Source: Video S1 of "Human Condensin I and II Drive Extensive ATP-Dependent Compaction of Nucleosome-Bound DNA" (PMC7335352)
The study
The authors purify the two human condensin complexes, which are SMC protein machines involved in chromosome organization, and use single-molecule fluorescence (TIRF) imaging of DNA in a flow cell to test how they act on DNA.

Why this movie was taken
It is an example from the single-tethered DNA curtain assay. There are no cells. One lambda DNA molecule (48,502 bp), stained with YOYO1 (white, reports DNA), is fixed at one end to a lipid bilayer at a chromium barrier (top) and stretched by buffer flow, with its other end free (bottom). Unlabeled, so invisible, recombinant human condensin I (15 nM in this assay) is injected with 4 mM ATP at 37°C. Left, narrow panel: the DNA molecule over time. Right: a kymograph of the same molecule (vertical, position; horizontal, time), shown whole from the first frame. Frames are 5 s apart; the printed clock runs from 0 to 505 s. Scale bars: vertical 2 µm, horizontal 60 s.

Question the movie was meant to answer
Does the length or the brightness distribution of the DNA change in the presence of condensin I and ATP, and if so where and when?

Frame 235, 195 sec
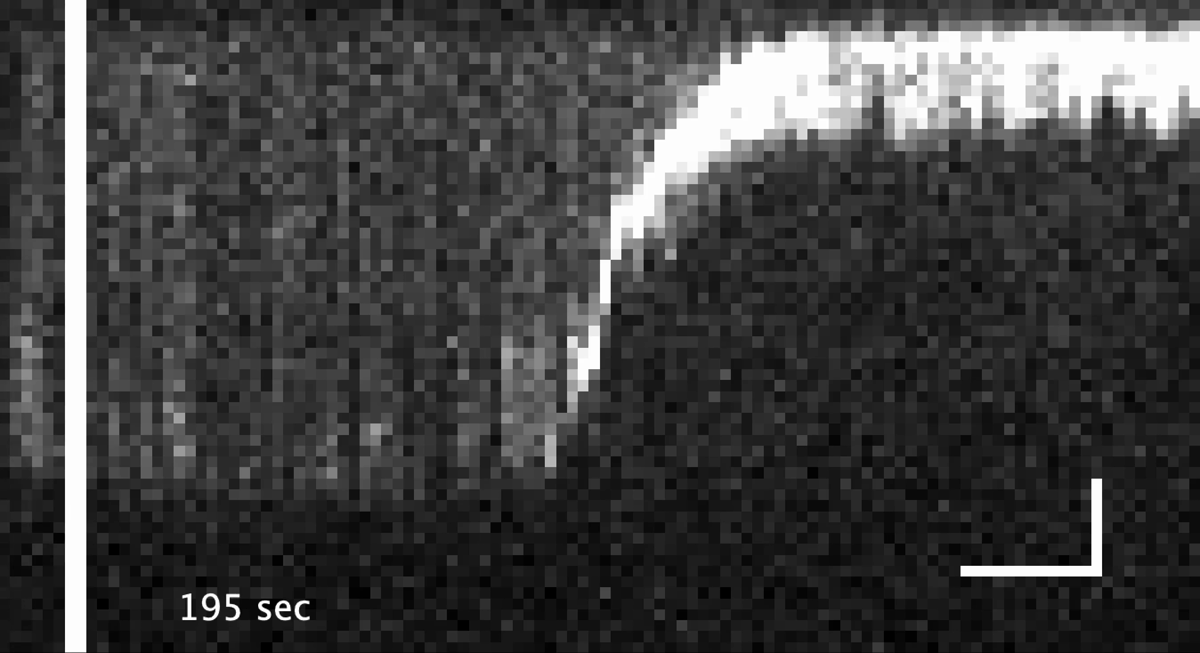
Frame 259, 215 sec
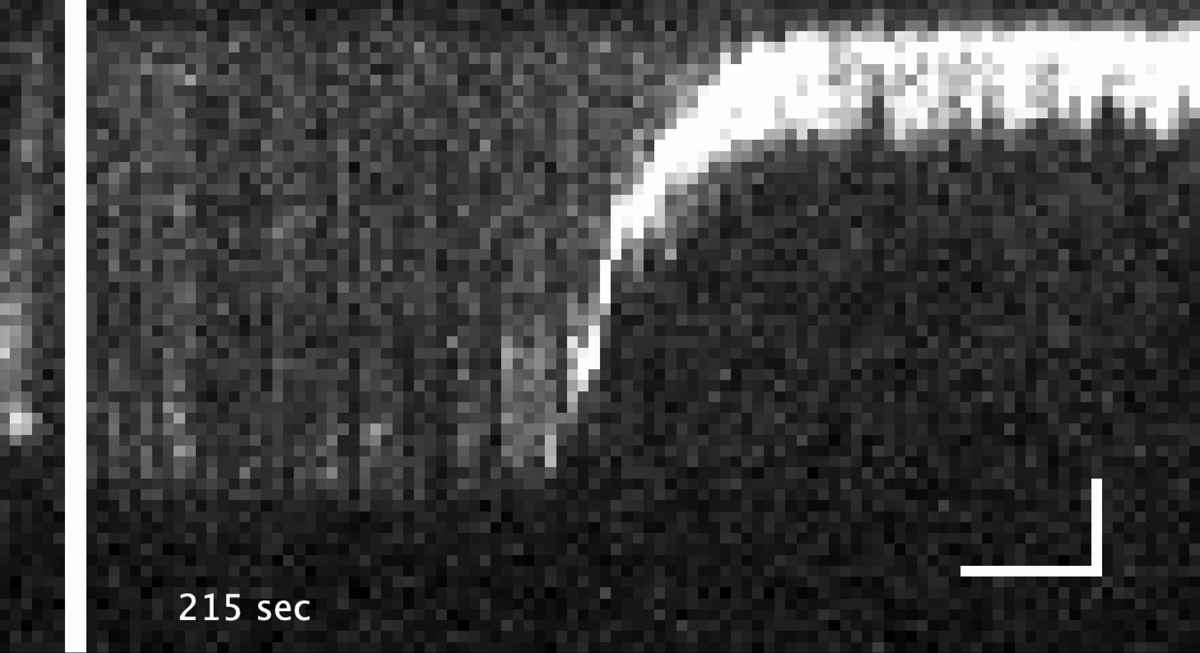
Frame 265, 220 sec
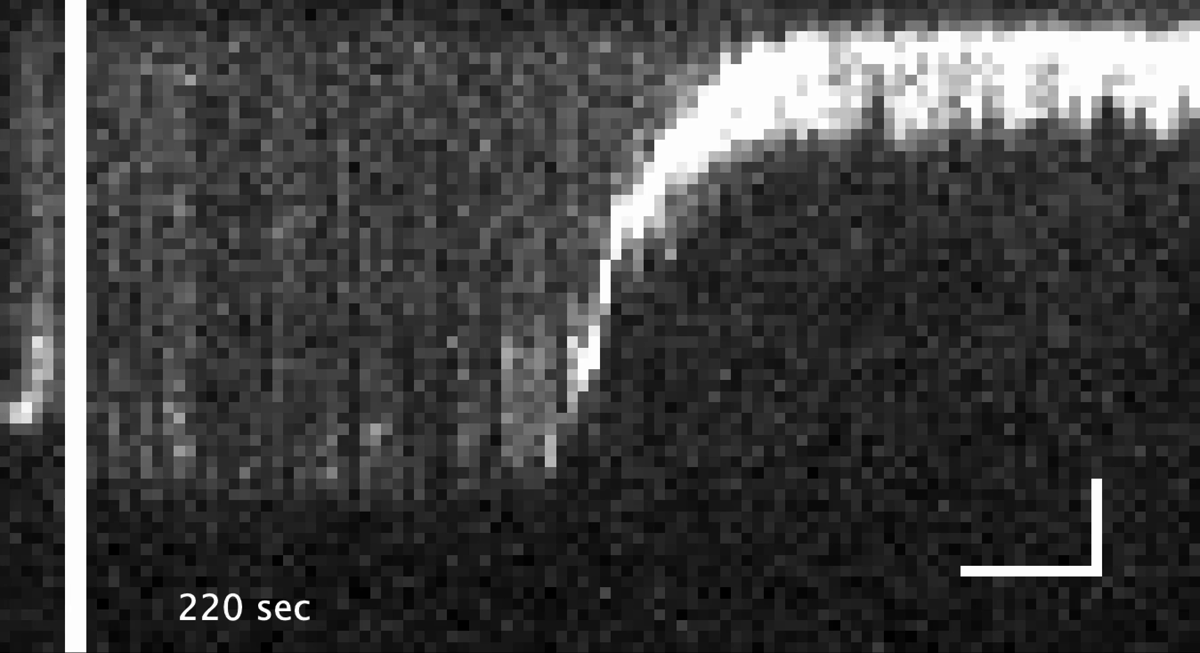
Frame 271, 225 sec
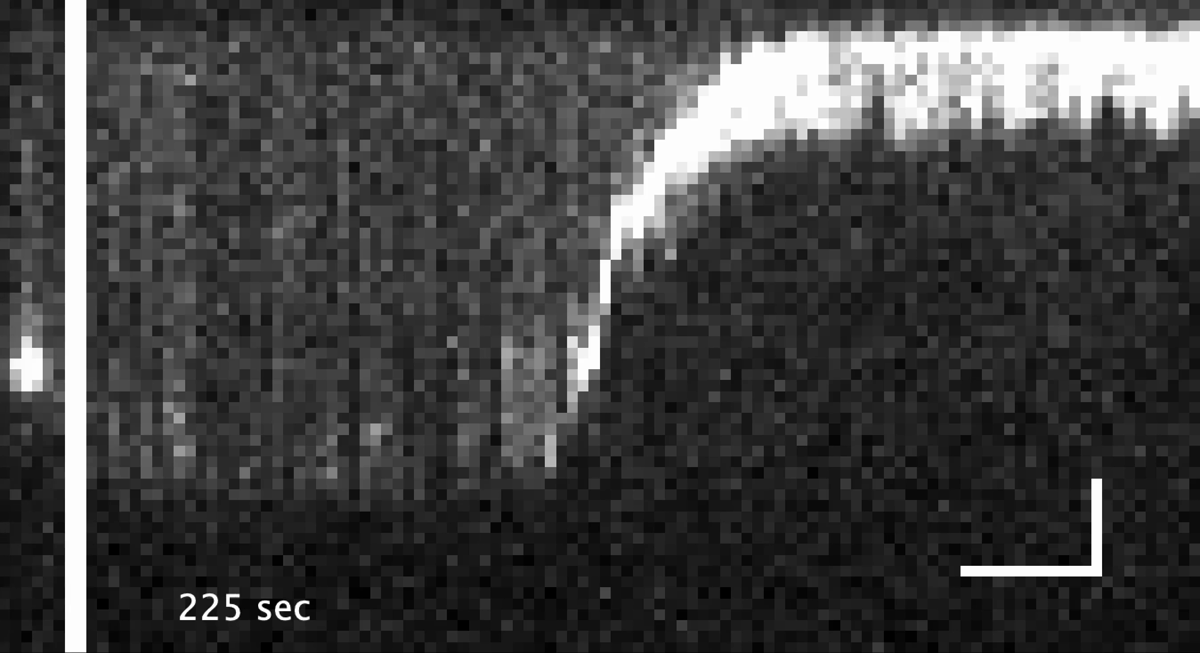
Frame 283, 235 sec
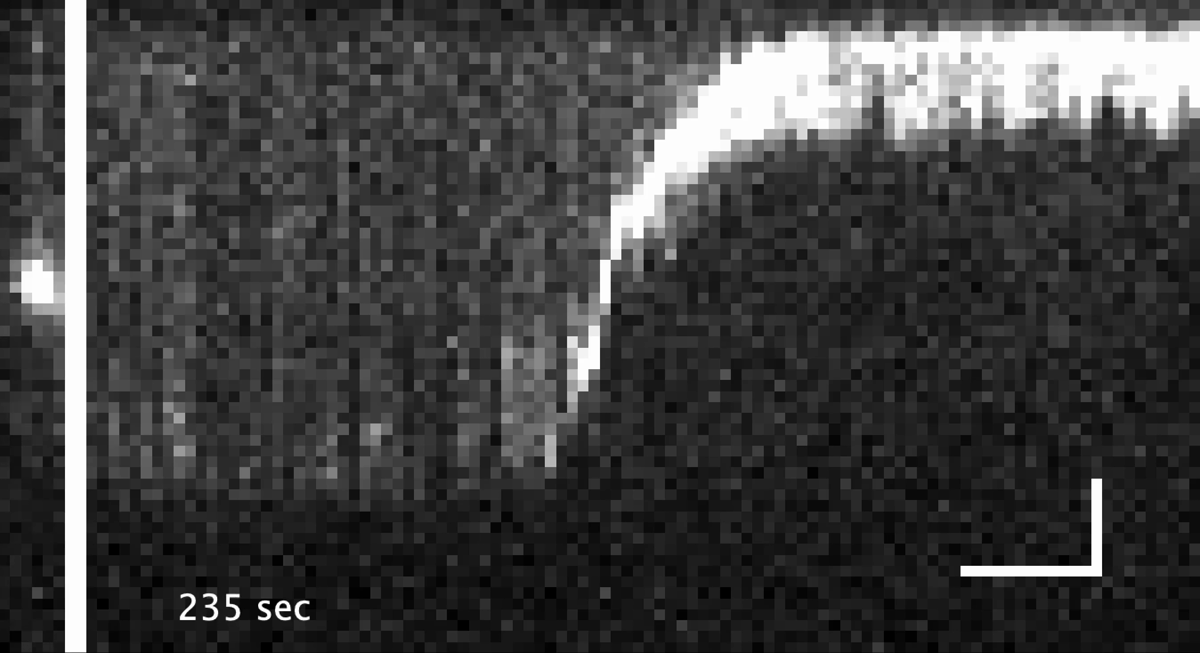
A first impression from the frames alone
The outer DNA brightens as a segment with a fairly sharp inner edge while the molecule is still at full reach. Frames: from 190 to about 205 s the outer third becomes clearly and lastingly brighter, and the kymograph shows this as a block with an abrupt inner boundary. The end still reaches ~9 µm. The notes estimate total signal at ~1.5 times usual, so redistribution of the same stain is not enough. Established: lambda contour (~16 µm) far exceeds 9 µm, flow tension falls to near zero at the free end, and TIRF weights height. Inference: slack in this region could let a small condensin-held loop or several bridges form without much loss of reach, or bound protein could hold the DNA nearer the surface. This may be an otherwise hidden loading or priming step that precedes compaction by 10–20 s. Against it, similar but weaker flickers occurred earlier.

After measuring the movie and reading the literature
Brief DNA brightening as condensin compaction begins
In one DNA molecule, the loose outer third looked about twice as bright for about 15-20 seconds just before human condensin I reeled it in, with the end already about half a micrometre short, which fits a small loop or fold at the slack end, though a loop was not directly tested.

A lambda DNA held at one end and stretched by flow is slackest at its free end. The first reader saw the outer third brighten as a sharp-edged block just before condensin I shortened this molecule, with the end apparently still at full reach.

First, what is missing. This is one event in one molecule with invisible protein. Labelled condensin here, measured no-ATP and no-protein controls, a test of DNA height above the surface and alignment over many molecules cannot be obtained from these files, so cause is untested.

The brightening is real. The kymograph is only one pixel column, so I summed the full width. From 190 to 205 s the outer third was 2.2 times its earlier mean, and 4 of 4 images exceeded all 35 earlier ones, without saturation. The gain was largest in a bead near the inner edge, with a trail to the end.

Two parts weaken. The end was already about 0.5 µm short, even against earlier images matched for brightness, so this is better seen as the start of shortening than as a hidden step before it. And the sharp edge is not special: 4 of 35 earlier images were as step-like. Only 2 of 4 block images still stand out after removing flicker shared with the inner DNA.

I favour, at about 50%, a small condensin-held loop or fold in the slack end. The authors read brighter trailing signal as such a loop and propose loop capture at the low-tension end. Against this, total signal rose 1.58 times and the inner DNA brightened too, so DNA nearer the surface must contribute. At 210 s the bead was gone and a tip punctum took over, so continuity with the productive run is not shown.

It does not clearly repeat. None of 4 testable movies shows the same outer segment. The labelled condensin I movie and the condensin II nucleosome movie show narrower tip bands with the end already drawn in, and no labelled protein is visible in the former. Figure S3A has similar patches by eye, some without a following initiation; ATPγS and Q-loop traces show only short streaks.

Figure 3B appears to show this molecule, block included, without comment. Work on yeast condensin and extracts already covers a lag before compaction and loops in slack DNA. What is left is an undescribed detail of a known process.

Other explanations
1) Outer DNA nearer the surface (TIRF height), by sticking or bound protein: 28%. For: total and inner signal rise too; inner and outer flicker together beforehand (r = 0.66); condensin II Q-loop mutant makes DNA stick and glow (Figure S2J). Against: the end is short beyond brightness-matched images and the gain is concentrated at the inner edge. Not tested directly; a mixture with a loop is likely.
2) Thermal fold-back or ordinary end flicker: 12%. For: step-like profiles in 4 of 35 earlier images; short end streaks in ATPγS and Q-loop kymographs (by eye). Against: 4 of 4 images exceed all 35 earlier ones in outer signal, in a row.
3) Static bridging by several condensins: 7%; inseparable from a loop here.
4) Display, kymograph or splicing artefact: 3%. Images update every 5 s and differ, pixels are unsaturated, effect survives full-width summing. The one-pixel line does distort the block's look.

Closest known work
PMC7335352 (source, opened) is nearest: same molecule, same loop idea and free-end initiation. Left as new: only that, in one molecule, a 3 µm outer patch with a bead at its inner edge comes and largely goes before the productive run. PMC5709735 (opened): yeast condensin in magnetic tweezers, lag and two-step binding before compaction; inferred from length and salt, no image of DNA distribution. PMC7316503 (opened): Xenopus extract, loops in slack DNA, side flow shows loop topology; double-tethered, no pre-shortening stage. PMC12377632 (abstract only): flow-stretched lambda DNA end tracked in TIRF, relevant to flicker and height.

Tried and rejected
Lateral-wobble artefact of the one-pixel kymograph: present, but does not explain the rise in the 6-pixel sum. Full reach: rejected, also against brightness-matched images. Uniqueness of the sharp edge: rejected, 4 of 35 earlier images are as step-like. mmc4 as a repeat: I first counted it (best four-column mean 2.4x median), but its profile is a tip band with the end already drawn in, and its pre-window once reached 78 against 97 in the band; withdrawn. mmc9 tip bands before later onsets likewise differ in geometry. mmc3 and mmc8: best four-column means only 1.25-1.6x median, mmc8's maximum coming 7-10 columns before onset. Labelled condensin in the mmc4 band: nothing above noise, while the later track is visible in the same view. Control kymographs could be viewed but not measured. Literature searches found no description of this segment.

